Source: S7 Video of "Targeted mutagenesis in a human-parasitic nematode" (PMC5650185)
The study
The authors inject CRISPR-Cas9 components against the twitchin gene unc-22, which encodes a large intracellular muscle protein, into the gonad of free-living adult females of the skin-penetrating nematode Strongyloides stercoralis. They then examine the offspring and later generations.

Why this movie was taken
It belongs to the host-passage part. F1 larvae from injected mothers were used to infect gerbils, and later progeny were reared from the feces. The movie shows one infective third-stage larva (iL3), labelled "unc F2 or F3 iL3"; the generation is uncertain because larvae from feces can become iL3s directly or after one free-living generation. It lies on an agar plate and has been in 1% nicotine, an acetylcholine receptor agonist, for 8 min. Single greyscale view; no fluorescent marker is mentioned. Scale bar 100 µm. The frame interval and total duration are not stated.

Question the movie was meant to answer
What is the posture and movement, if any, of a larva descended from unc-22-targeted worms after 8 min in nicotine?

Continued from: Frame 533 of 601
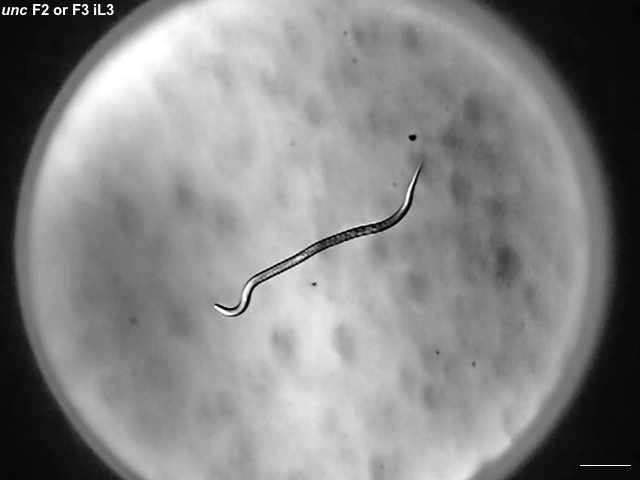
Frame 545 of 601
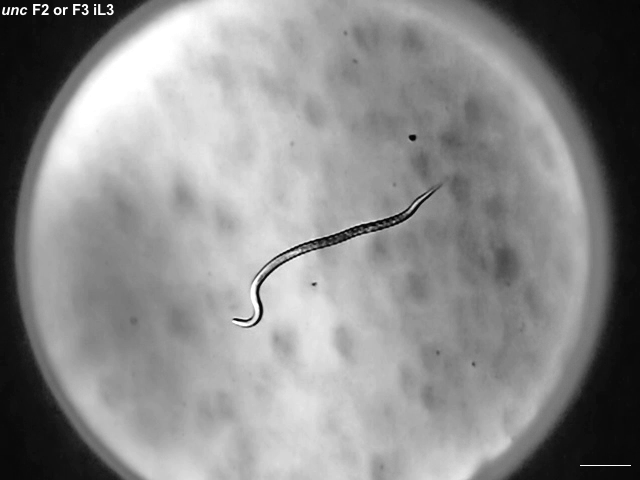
The larva's muscle makes one abrupt two-ended shift, then bends further at the front while the tail stays nearly still. The head hook first closes slightly, with the rest of the body almost unchanged. In a single step the front then bows and the tail springs outward by about 55 µm. Afterwards the short bend behind the hook keeps lengthening into the mid-body, as the hook opens to a shallower arc.

The rear bend retreats toward the tail tip and flattens while the front bend extends rearward. This favours some patterned motor-neuron drive and resembles the tailward progression I noted last time. However, the main change is a near-simultaneous jump, and the tail then stalls while the front continues, as expected from regional twitching in muscle probably poorly restrained without twitchin. Relaxation with cuticle recoil could also flatten the tail bend. Both ends move mainly sideways rather than along the body, so this bending again produces no clear crawling.

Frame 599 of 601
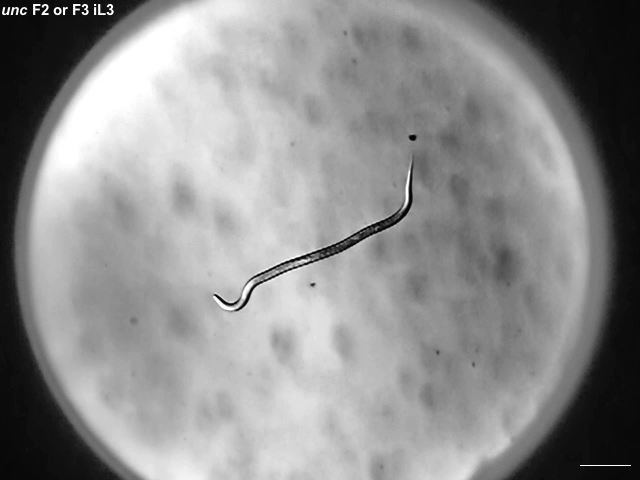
The larva's muscle alternates between bowing and tightening to the end of the movie, with front and rear only loosely coupled. At first the front bend shortens and the tail is drawn in by about 45 µm. The body then bows over several poses: the rear mid-body humps in the sense opposite to the tail bend, the head drops, and the tail swings out by more than 90 µm until its net bend is lost. The front lets go first, with the tail still out; in the next step the tail springs back by almost 100 µm with the front scarcely changed. Several smaller bow-and-tighten rounds follow, leaving the tail bend sharp and the mid-body almost straight.

The paired bowing suits intermittent motor-neuron drive or leverage along the body. The staggered recovery, front before tail, favours regional twitching. The larva's answer to nicotine is therefore a persistently hooked head with jerky, reversible bending rather than paralysis or effective crawling, unlike the nearly motionless coil of the wild-type larva in the paper's matching movie. That matches the twitcher response of *C. elegans* and *Strongyloides* *unc-22* mutants [PMC6646703] and probably reflects inherited *unc-22* loss, but movement alone cannot establish the genotype.

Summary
Nematode body-wall muscle lies in longitudinal strips that bend the body against internal pressure. Nicotine excites it by opening acetylcholine receptors. Twitchin, a giant sarcomere protein, helps regulate contraction; *C. elegans* without it twitches, and nicotine enhances this while stopping wild-type worms [PMC9935820].

The frame interval is unknown, and each image is repeated for about three frames, so frame numbers serve as times. At frame 1 the larva holds an S with a hooked head. By frame 75 the tail has swung and the front has flexed repeatedly, so muscle is still contracting and relaxing. Brief jerks recur throughout, sometimes at both ends together (113–129, 243–255, 471–489), sometimes mainly at one (209–215). The tail bend is lost by 329 and reverses; the reverse bend deepens abruptly at 347 and withdraws tailward until 377. The usual bend then flips back and rebuilds by about 419. The tail opens again at 495, loses its bend near 563 and recovers. The hook never straightens, and the body centre ends within about 20 µm of its start. Over the whole movie the two tips tend to move together, but bending in the front, middle and rear rises and falls almost independently. Bending of the body between them therefore swings the tips, and no single rhythm drives all regions. Poorly restrained contraction probably causes the jerks, perhaps with some surviving motor-neuron drive.

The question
The larva is not paralysed after 8 minutes in nicotine. It holds an open, bent posture with a hooked head and a changing tail bend, and moves in jerky, reversible bends without effective crawling. The movie answers this clearly for this one animal. Frames 1, 159, 303, 443 and 599 show the lasting hook and changing tail; the intervals 75–83, 243–255 and 471–489 show rapid reversals. In the paper's matching movies a wild-type larva lies in a tight coil and almost keeps its outline (about 97% overlap six frames apart, against 67% here), while an *unc* F1 larva thrashes even more (33%) and shifts by over 100 µm.

It answers only partly whether the larva inherited *unc-22* loss. The behaviour matches the mutant response and not the wild-type one, but one animal of each kind was compared, and this movie contains no sequence and no view before the drug. Because the *C. elegans* twitcher phenotype is dominant [PMC6646703], twitching would not show whether one or both copies are disrupted.

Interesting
1. The head hook persists on one side while the tail loses and even reverses its bend. The *unc* F1 larva's head end bends to both sides, so the hook is probably not a general effect of losing twitchin. It may reflect this animal's uneven (mosaic or partial) muscle defect, drug exposure or posture at onset. I am sure of the difference, unsure of the cause. Film many genotyped larvae across nicotine doses.

2. The rear bend sometimes moves tailward (reverse bend 347–377, usual bend 377–399, and partly 509–539), by roughly a tenth of the body length or more, while the front rebounds separately. Some motor-neuron patterning may survive; in *C. elegans* cholinergic motor neurons carry acetylcholine receptors too [PMC2789318], so nicotine might also drive it. Confidence is moderate for the shift, low for its neural origin. Record at a known, high frame rate, image muscle calcium, and silence the motor neurons.

3. Bending is concentrated near the head and at the rear end of the dark, granular gut, and is weak from about 30% to 65% of body length. Part of that quiet stretch is the pale region that is probably oesophagus, so a packed gut alone cannot explain it; stiffness, muscle response or leverage might. Confidence is low for any cause, because bending also spreads into this region (347). Compare curvature along freely crawling wild-type larvae and along larvae that have used up their gut stores.

